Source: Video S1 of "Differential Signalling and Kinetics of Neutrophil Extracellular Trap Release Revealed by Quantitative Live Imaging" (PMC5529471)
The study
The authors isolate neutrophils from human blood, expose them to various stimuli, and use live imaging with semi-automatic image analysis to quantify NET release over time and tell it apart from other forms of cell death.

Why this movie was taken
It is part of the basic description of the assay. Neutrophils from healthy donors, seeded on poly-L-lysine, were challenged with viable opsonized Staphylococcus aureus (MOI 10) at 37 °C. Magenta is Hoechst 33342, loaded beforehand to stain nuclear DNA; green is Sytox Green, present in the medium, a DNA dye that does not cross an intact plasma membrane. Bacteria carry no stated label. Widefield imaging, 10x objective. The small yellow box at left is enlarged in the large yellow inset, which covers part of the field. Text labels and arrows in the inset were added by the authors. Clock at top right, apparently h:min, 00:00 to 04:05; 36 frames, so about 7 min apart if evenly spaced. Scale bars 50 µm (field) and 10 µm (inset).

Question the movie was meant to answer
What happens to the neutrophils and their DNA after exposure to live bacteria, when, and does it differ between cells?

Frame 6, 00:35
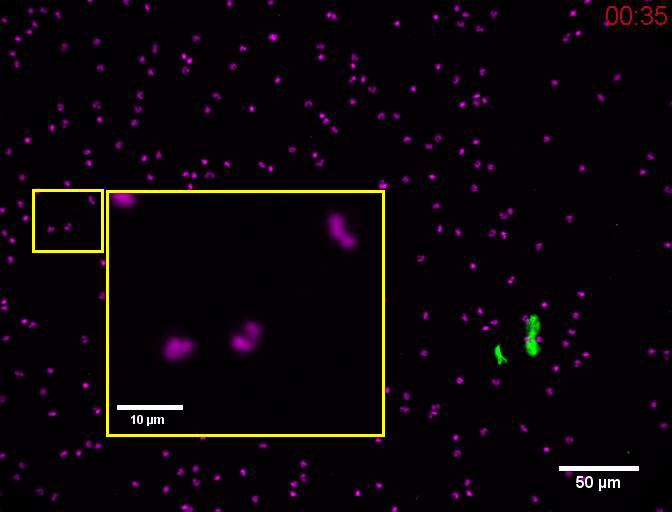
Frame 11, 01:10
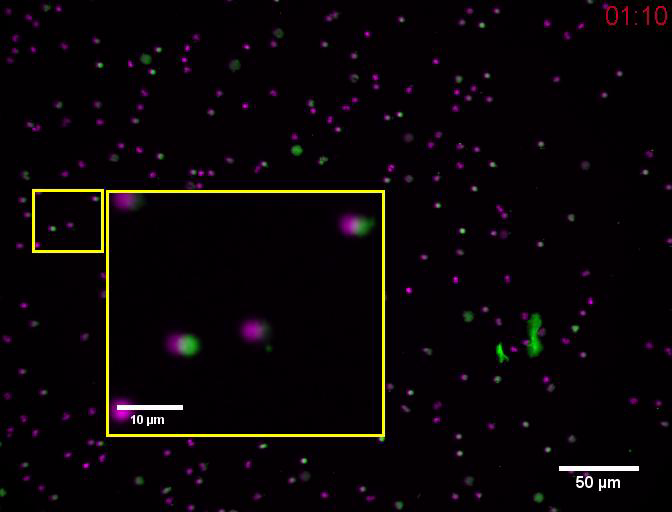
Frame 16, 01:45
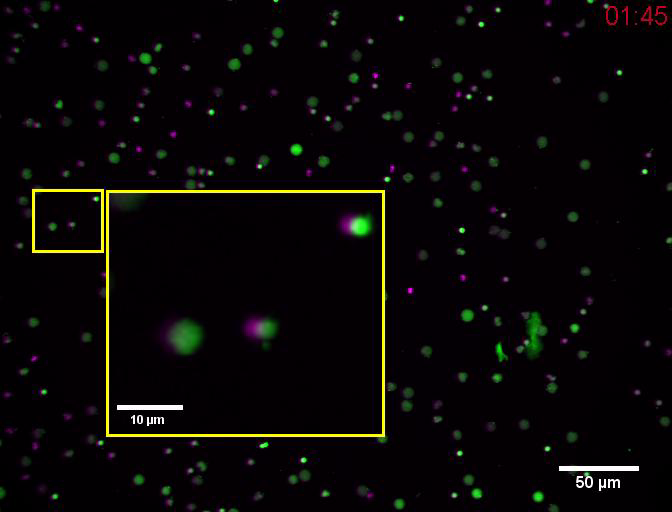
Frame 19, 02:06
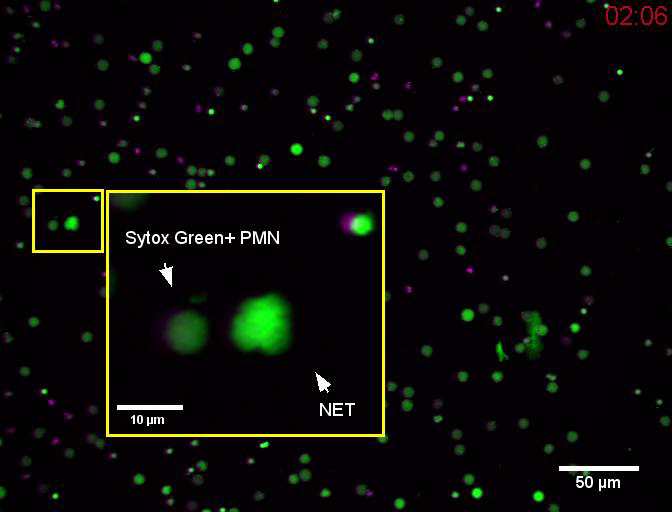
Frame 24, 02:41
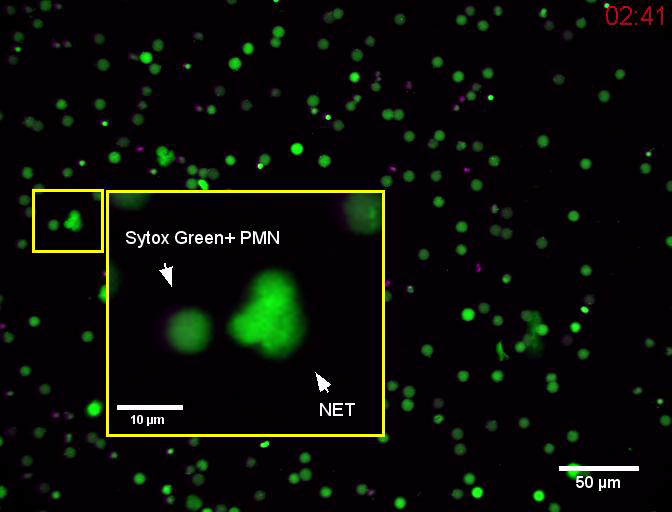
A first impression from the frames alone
The slowly leaking cell releases the NET while the two quickly bright cells stay closed. Seen: the middle nucleus keeps a faint Sytox signal and clear Hoechst from 01:03 to 01:45, then bursts by 01:59. The left and upper right nuclei become strongly Sytox-bright while compact and end as closed discs. Inference: a small, slow leak may let calcium in while the cell keeps the ATP, proteases and PAD4 needed for chromatin processing, whereas a large early leak could drain them and freeze the DNA in place. If so, the early slope of Sytox uptake could predict fate an hour ahead. The evidence is one NET and two closed cells.

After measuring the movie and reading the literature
Slow dye leak not shown to predict NETs
In one trio of white blood cells the slowest to take up dye was the one that burst open, but across one movie 7 bursting cells did not differ clearly from 153 cells that stayed closed, and at least two quickly brightening cells burst after more than an hour as closed discs.

The tests that would settle the proposed mechanism, measuring calcium, ATP, PAD4 or lost cell contents, cannot be run on this movie. The one that can, dye-uptake rate against fate, showed no difference.

Neutrophils meeting live S. aureus first let in the small dye Sytox Green; some later spill DNA as NETs. The first reader saw that, in the enlarged trio, the slowest cell was the one that spilled. This is largely as described. The middle nucleus is later and dimmer than the left and upper right nuclei, which saturate the display and end as closed discs. But it is almost unlabelled at 01:03, and at equal age it is only about a third below the upper right cell.

Across the rest of this movie, 7 opened cells and 153 closed cells did not differ in early rise (AUC 0.44, 95% CI 0.25-0.65; 0.48 without the index cell). Thirty of 153 closed cells were as slow as the index cell. Some measures do lean the first reader's way: the opener median is lower, 5 of 7 fall below onset-matched closed cells (p=0.38), and Sytox just before opening is lowish (p=0.06 or 0.31). Compact-stage brightness leans the other way (p=0.02, exploratory). A modest bias is therefore not excluded.

Three of the 7 openers brightened faster than the closed median. Cell 10 was a closed disc for about 90 minutes before bursting; cell 147 for about 140, though its opening is seen only in the last frame. Cell 99 waited about 42 minutes but has no usable slope. Cell 85 shows DNA beside a disc, where a hidden neighbour is possible. These late openings are 3 of about 140 disc cells; nearly all others stayed closed.

The other movies do not test the idea within one leaky population. In the paper, the calcium chelator BAPTA-AM barely changes NET release to live S. aureus (Fig 4A), which speaks against the calcium part. Fig 1F pictures this pair, with time labels that conflict with the movie clock, and no figure viewed relates leak rate to fate. Fig S4 shows both populations largely level after four hours, which fits the paper's view for most cells.

Swelling before rupture is already described with PMA (PMC6138659). What is seen is one slow opener beside two faster closed cells. That slow leakage causes or predicts NET release is untested as mechanism and unsupported as a field-wide correlation. Score it low.

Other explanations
1. Small slow leak preserves calcium, ATP and PAD4 chemistry (first reader), about 7%. For: trio; non-significant leanings listed above. Against: no field-wide slope difference; fast openers exist; in Fig 4A the calcium chelator BAPTA-AM leaves NET release to live S. aureus near control. Sytox rate also depends on chromatin access and dye supply (4 nM), so it is not a measure of pore size. Mechanism untested.
2. A weak, non-mechanistic slow-leak bias too small for 7 cells to show, about 10%. For: opener median 3.5 against 4.7. Against: p=0.61.
3. Several routes to NETs: compact to spreading (21, 95, 128, 133), dim decondensed then burst (163, 204), long closed disc then burst (10, 99, 147), about 10%. For: montage, a check. Against: 2-4 cells each; no citrullination per cell.
4. Artefact as sole cause, about 3%: saturation, Hoechst-Sytox offset, compression, tracking. The lag is visible by eye, so this only limits precision.
5. For late openings, an unseen neighbour: possible for cell 85, where a disc remains; unlikely for 10 and 147, with no other nucleus beside them in the crops.

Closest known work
PMC5529471 (source, opened): nearest. Same cells and two fates; no rate-fate test.
PMC6138659 (Neubert 2018, opened, passages): chromatin swells inside the cell until the membrane ruptures, with a point of no return. Same order of events; PMA-stimulated in the passages read, and not toxin-leaky cells sorted by dye uptake.
PMC5423591 (opened, passages): live-imaging comparison of NET inducers including live S. aureus; no leak-rate predictor in the passages read.
PMC7132277 (tried, not available). PMC6817590, PMC8884242, PMC13576733 (search openings only, not opened): calcium, PAD4 and calpain; S. aureus and NETs; staphylococcal toxins and vital NET release.
Left as new: nothing for the slow-leak predictor. At most, 3 single-cell cases of late opening from a leaky closed disc with live bacteria.

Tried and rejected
Slope against fate: no difference. Onset-matched: 5 of 7 below median, p=0.38. Compact maximum: openers higher. Sytox before opening: leans low, p=0.06 or 0.31. Low-threshold size cut-off for NETs rejected because it merged touching discs; openers chosen by eye. First manual tracking script failed and its upper-right seed sat on the yellow frame, so that cell was measured only in the inset. Cell 126 and the one under the scale bar left out because annotations cover them; cell 99 has no usable slope. Cluster 86 and several touching or doubtful tracks excluded. The automated screen missed 85, 99 and 163, so it undercounts. Positive check: the index NET's jump is recovered.

